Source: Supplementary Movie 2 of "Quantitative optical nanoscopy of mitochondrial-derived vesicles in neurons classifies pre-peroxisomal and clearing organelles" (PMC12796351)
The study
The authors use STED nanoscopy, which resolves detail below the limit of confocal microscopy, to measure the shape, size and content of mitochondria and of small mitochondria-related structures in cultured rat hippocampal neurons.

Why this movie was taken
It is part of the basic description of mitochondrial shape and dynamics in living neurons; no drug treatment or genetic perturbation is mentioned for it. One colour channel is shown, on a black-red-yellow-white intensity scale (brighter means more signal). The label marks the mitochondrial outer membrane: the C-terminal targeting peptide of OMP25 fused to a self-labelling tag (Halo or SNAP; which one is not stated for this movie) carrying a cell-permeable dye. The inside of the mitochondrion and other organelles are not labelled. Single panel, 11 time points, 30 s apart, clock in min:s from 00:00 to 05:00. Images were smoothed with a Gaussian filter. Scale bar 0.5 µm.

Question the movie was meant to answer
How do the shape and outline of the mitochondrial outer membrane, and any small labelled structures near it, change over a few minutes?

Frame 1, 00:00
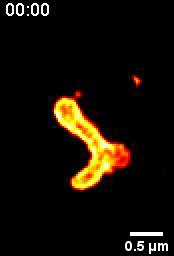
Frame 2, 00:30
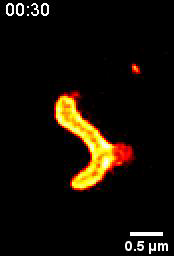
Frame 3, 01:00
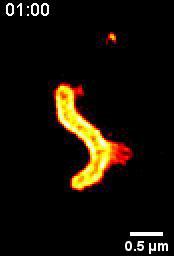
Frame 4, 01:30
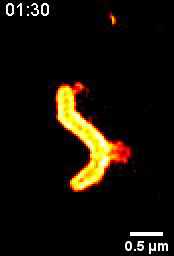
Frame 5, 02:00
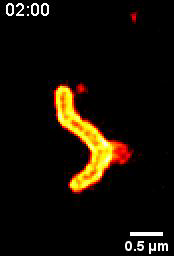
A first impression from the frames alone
A hooked side protrusion loses its neck within 30 s, a candidate outer-membrane vesicle release. Seen: a faint bridge joins body and rim at 00:30-01:30, the outer part becomes a hook at 01:30, and at 02:00 a compact spot remains with a gap. No clear neck returns, even at 03:30-04:30 when the adjacent arm is bright. Known: mitochondria can release small vesicles, and pulled thin tubules can disconnect. Inference: scission of a thin protrusion in an unperturbed neuron is plausible. Letting go of a docked vesicle, or a tether too thin to see, would look similar.

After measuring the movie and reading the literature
Small membrane bud partly separates from a mitochondrion
A small blob beside the tip of one nerve-cell mitochondrion is joined to it by a clear bridge at 1.5 minutes and far less so 30 seconds later, an event the authors already show and describe as vesicle release, although this film cannot prove that the membrane was cut.

Scission itself cannot be tested on this film: that needs bleaching of the spot, electron microscopy or faster two-colour imaging. What can be tested is whether a visible bridge existed and whether it went, in one event (n = 1).

The first reader saw a protrusion beside a mitochondrial tip lose its neck between 01:30 and 02:00. A bright rim and a nearby spot can look joined through blur alone, so I compared the link with the overlap expected without a bridge. At 01:30 the bridge is real: 33.8 against 7-18, above prediction in 9 of 9 analysis settings, and above the 6-20 given by an isolated spot pasted at that distance. At 04:00, with the same 129 nm spacing, the link is only 12.8.

Several results go against a clean cut in 30 s. At 02:00 the link is much weaker (10.0) but not gone: a small excess persists in 9 of 9 settings at 02:00 and 03:00. At 02:30 the spot comes back close. No excess is found from 03:30 to 05:00, and only at 05:00 is the gap deep (6% of spot peak). A compact spot is present at 00:00, so the bud's birth is not filmed. The bridge at 01:00 cannot be told from blur, and those at 00:00 and 00:30 are insecure.

The best reading is a labelled protrusion that loses its visible neck and stays nearby. I put true scission by 05:00 at 42%, a hidden tether at 28% and a docked vesicle letting go at 26%. Cause is untested, and 'outer membrane only' is inferred from a single label.

In the five other movies, a spot stands apart from a mitochondrion in three: 1, 5 and 6. But Movie 5's lateral spot comes nearer again, Movie 3's lateral spot stops being distinct, as if absorbed or overlapped, and Movie 4's bud stays close. No other movie shows a lateral spot that leaves and stays apart.

The event is not new. The paper describes the lateral protrusion, 72 nm neck and excision from this movie, and Supplementary Fig. 1k,l shows this tip with the hook and the circled spot. Its panels seem by eye to be movie times 00:00, 01:30 and 05:00. Related disconnections are known in COS-7 cells and Arabidopsis.

What the recheck adds is a caution: neck weakening is well supported, but neither clean 30 s scission nor the bud's birth is shown.

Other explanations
1) A tether remains, too thin or dim to see or out of the focal plane, for some or all of the film: about 28%. For: excess at 02:00 and 03:00 in 9/9 settings; spot stays near. Against: no excess 03:30-05:00; 05:00 saddle 3.5 is inside 3.0-5.2.
2) A pre-existing vesicle, or a pre-peroxisome carrying the label, docks and lets go: about 26%. For: compact spot at 00:00, return at 02:30, lateral spots near again in Movies 3 and 5. Against: bridge and hook at 01:30 exceed overlap of two blurred objects.
3) Blur or display artefact only: about 4%. It can explain 01:00 and perhaps 00:00-00:30, but not 01:30 (pasted unbridged spots give 6-20, measured 33.8).

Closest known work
Nearest: PMC12796351 (source, opened): same event, same movie, same interpretation; nothing about the event itself is left as new, only the blur test, residual link and return at 02:30.
PMC10998583 (opened, passages): thin tubules protrude and disconnect in COS-7 cells with an Omp25 outer-membrane probe, with matrix-excluded vesicles under pulling force and DRP1/MFF and ER involved; differs in cell type and tail shape.
PMC4713473 (opened, passages): Arabidopsis outer-membrane protrusion without matrix marker pinched off at its tip in seconds; differs in organism and in having two labels.
PMC13684317 (abstract opening only): DRP1-dependent scission of mitochondrial vesicles in valve cells; not opened.

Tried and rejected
First no-bridge tests failed at 02:30 (spot merged with arm mask), a check picked the wrong object at 03:00; replaced by a check. In a check the mask still fails in some settings at 02:30 (distance up to 421 nm), so its 2/9 is weak. Later-frame step correlation in a check is invalid and unused. Summed spot signal (27 at 00:00, 51 at 01:30, 36 at 02:00, 41-59 later) comes from a saturating display and cannot test whether membrane supply stopped. Movie 3's loss of a distinct spot was judged by eye on sampled frames.

